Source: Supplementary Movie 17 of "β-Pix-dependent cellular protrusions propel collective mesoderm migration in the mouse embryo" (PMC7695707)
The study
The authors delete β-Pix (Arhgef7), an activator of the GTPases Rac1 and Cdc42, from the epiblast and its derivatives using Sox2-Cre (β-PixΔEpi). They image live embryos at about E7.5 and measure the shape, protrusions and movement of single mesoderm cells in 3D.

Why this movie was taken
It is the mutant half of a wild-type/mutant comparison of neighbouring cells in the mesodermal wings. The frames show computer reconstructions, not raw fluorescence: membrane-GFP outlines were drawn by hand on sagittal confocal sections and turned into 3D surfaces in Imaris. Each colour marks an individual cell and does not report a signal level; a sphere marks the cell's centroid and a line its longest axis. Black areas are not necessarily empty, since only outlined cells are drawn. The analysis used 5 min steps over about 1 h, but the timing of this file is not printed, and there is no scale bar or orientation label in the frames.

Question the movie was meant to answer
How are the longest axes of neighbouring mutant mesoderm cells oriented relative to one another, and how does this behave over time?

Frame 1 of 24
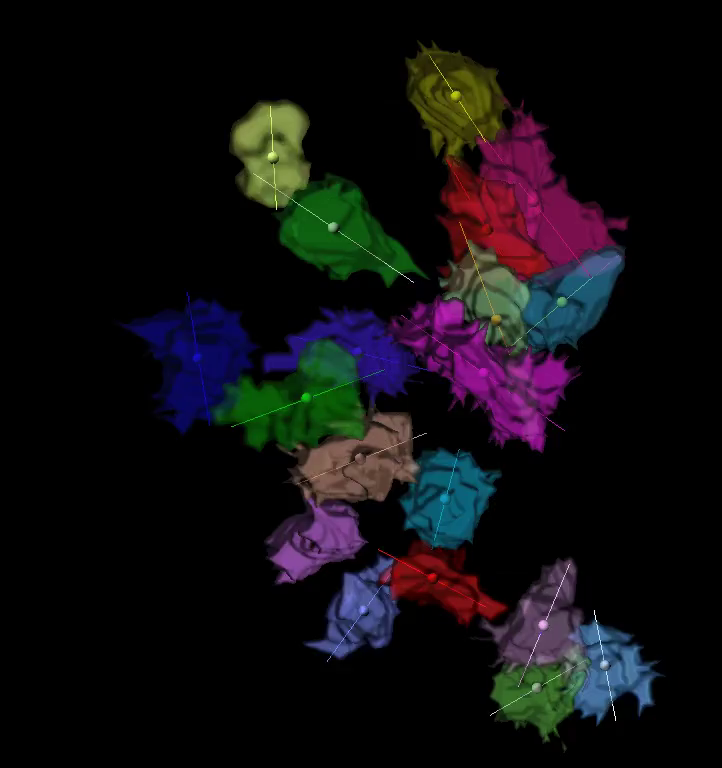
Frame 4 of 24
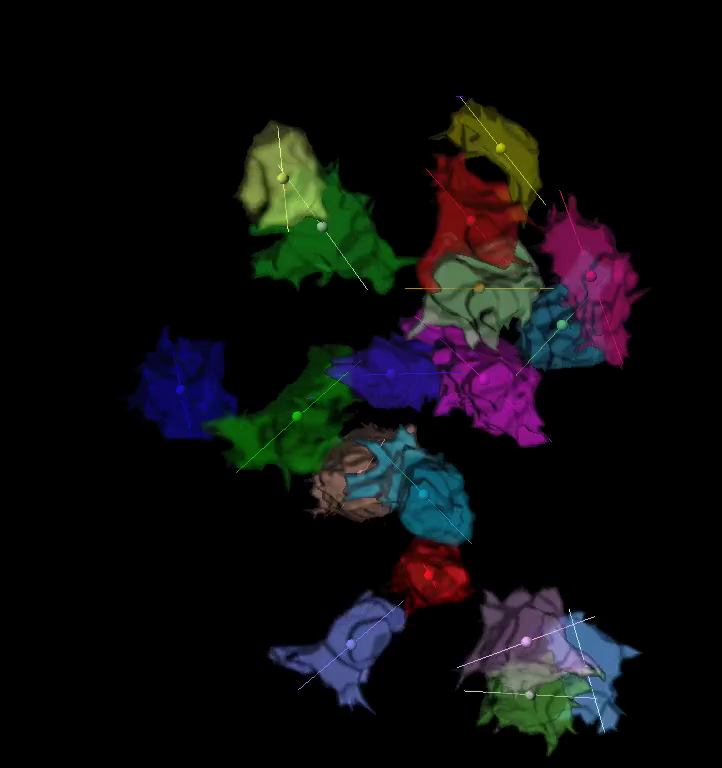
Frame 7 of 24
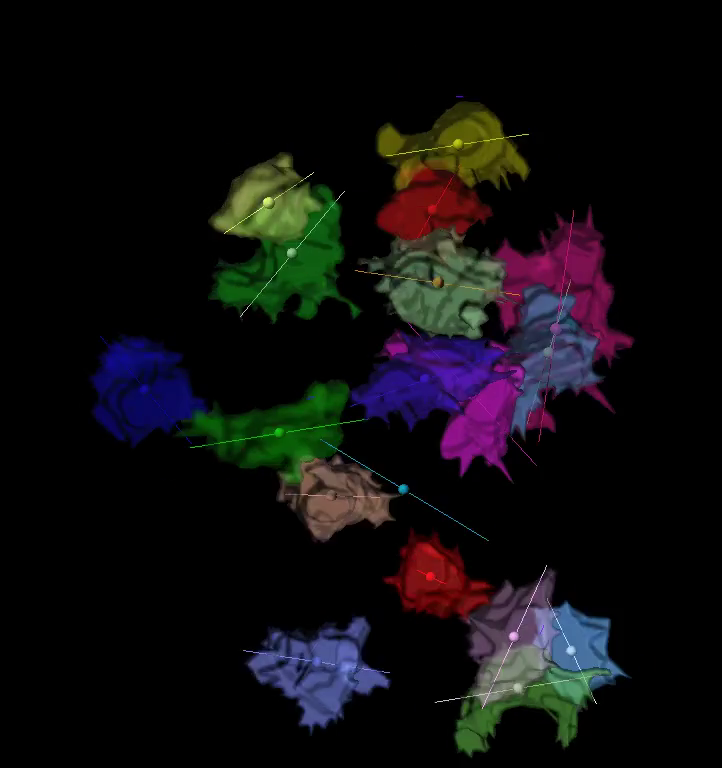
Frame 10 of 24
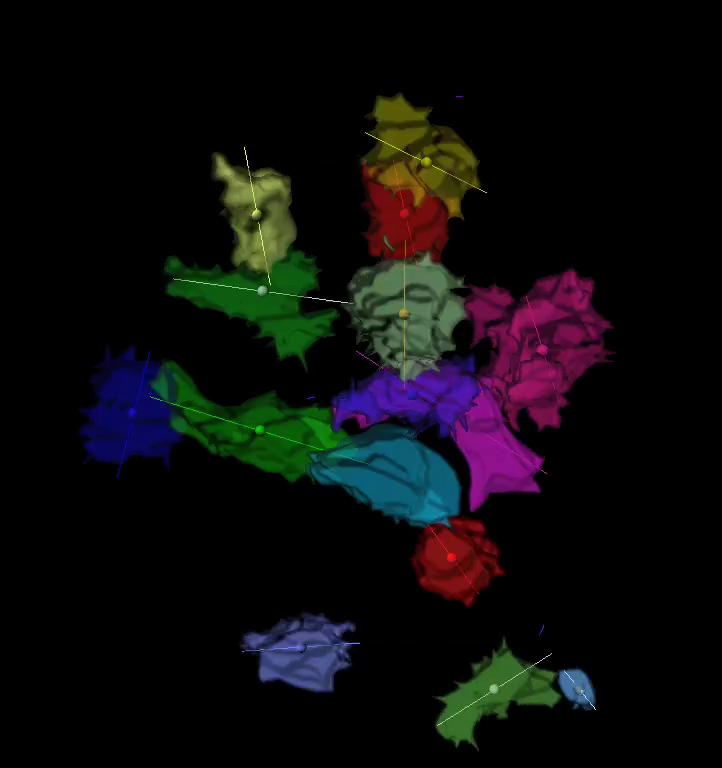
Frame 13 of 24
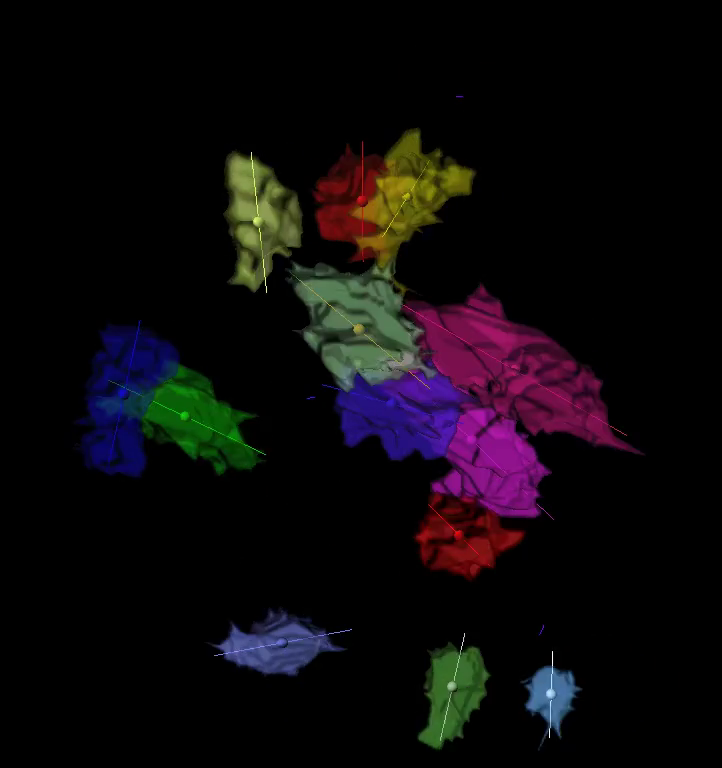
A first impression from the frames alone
One mesoderm cell first moves against its neighbours' direction, then reverses with the cluster. Over frames 1 to 7 this cell moves roughly half a cell length or more away from the elongated middle cell and toward the far-end cell, while the central cell and left-hand pair move the opposite way. It pauses until about frame 12, then travels back with the cluster until frame 24. Opposite movement of former neighbours within one field argues against uniform drift and shows that a mutant cell can reverse its net course. Joining the cluster may have redirected it through adhesion or crowding, or it may have been carried. The notes describe the cluster advance but not this reversal.

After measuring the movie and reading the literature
A mutant cell's about-turn, already drawn by authors
One mesoderm cell lacking β-Pix really does move about 12 µm against most of its neighbours and then turn back as most of the field shifts the same way, but the authors' companion movie already draws this cell's track with the turn, and the paper already describes such behaviour.

In the mouse gastrula, mesoderm cells normally spread forward with their neighbours. This movie shows hand-traced cells from one embryo lacking β-Pix. The first reader noticed a cell that travels against its neighbours and then comes back. Why it turns cannot be tested here, and how often such turns occur in either genotype was not tested.

The movement itself is real, in one of nine measured cells. The violet cell shifts about 12 µm right over frames 1-7 while 6 of 8 others shift left, three of them by only 1-2 µm. In the image it turns at frames 7-8, then travels about 31 µm left over frames 12-24.

Three measurements narrow the story. First, Movie 15 shows the same cells over raw membrane-GFP with a clock; tissue beside the violet cell slides right by about 4 µm in the first 25 min, leaving roughly 8 µm of the outward leg. Second, the return is largely shared: 7 of 8 others go left by 8-44 µm in frames 12-24, and deep pink also goes out and back. Third, relative to the median of the other cells violet does not turn at frame 7; it stays 14-18 µm ahead until frame 16 and only then falls back. The early turn may therefore be carriage.

Did joining the cluster redirect it? Violet's steps correlate with magenta's in frames 8-24 (r 0.72) but not with sage or pink. It overlaps magenta in projection by frames 4-5, before the turn. A shared shift or mask borders could produce the correlation, and projection cannot show contact. Adhesion is allowed, not shown. Low persistence (about 0.45 by eye, near the published mutant mean of 0.5) plus a shared late shift is the simplest account.

An identity swap is unlikely in the first hour, because Movie 15 draws one continuous track. Turning may not be confined to mutants: about 1 of 14 wild-type tracks in Movie 14 goes left then right, although its left leg may be drift.

The authors already have this. Movie 15 plots the outward leg and the turn; its legend names 'opposing directions, and looping migration tracks'; the text says mutant cells changed direction about half the time; Fig. 6g plots it. Control mesoderm also meanders and tumbles (PMC6450669). Left over is a second-hour return of one cell, cause unknown. Confirmed, but ordinary.

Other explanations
1. Joining the cluster redirected it (adhesion or crowding): about 20%. For: violet stays 14-22 µm from magenta in projection after f7 apart from brief variation; step correlation with magenta changes from -0.26 (f1-8) to 0.72 (f8-24), and sustained leftward motion starts at f14 in violet and f15 in magenta; sage reaches violet in projection at f8. Against: only 1 of 8 neighbours correlates above 0.5, sage being -0.12 and pink 0.11; violet overlaps magenta by f4-5, before the turn; a shared field shift, or shared colour-mask borders, could give the correlation; projection cannot prove contact. Cause untested.
2. Passive carriage on both legs as a full account: about 10%. For: local tissue drifts right about 4 µm early; f7-16 return vanishes relative to the field. Against: the outward leg is 2-3 times local drift, and after f16 violet overtakes the field by 14 µm.
3. Whole-field drift or camera motion: about 2%. Neighbours move oppositely, pale yellow keeps its x, fixed specks stay put; Methods used only files without embryo movement.
4. Identity swap or tracing error: about 3%. Movie 15 has one continuous authors' track over raw GFP, but from the same hand tracing; no raw counterpart for the second hour was found in the movies opened.

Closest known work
PMC7695707 (source, opened): same cell, same turn drawn in Movie 15, general behaviour stated. It does not single out this cell in words or draw the second hour's return.
PMC6450669 (Saykali 2019; passages read): control embryonic mesoderm is meandrous (straightness about 0.5), cells stop and tumble, and 16 of 24 colliding pairs stay attached for 2.5 h. Same: irregular paths, staying together. Differs: no β-Pix loss, no reversal singled out.
PMC3704669 (Ichikawa 2013; passages read): mesodermal nuclei migrate individually. Same: neighbours diverge. Differs: nuclei, no β-Pix loss.
Left as new: at most the second-hour return of one cell, cause unknown.

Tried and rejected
Identity swap: unlikely in the first hour given the Movie 15 track. Pure drift: about 4 of 12 µm. First drift script failed on a library argument, replaced by masked correlation with a synthetic control. Automatic hue extraction of the Movie 15 tracks was mostly sparse, so vertices were read by eye. Turn relative to neighbours at f7: came out against, the relative turn is after f16. Mutant-only turning: not supported, a wild-type cell goes about 5 µm left then 16 µm right, though wild-type background drifts left 3-8 µm with low correlation, so its left leg may be drift. Frequency by genotype: not testable with one embryo each.

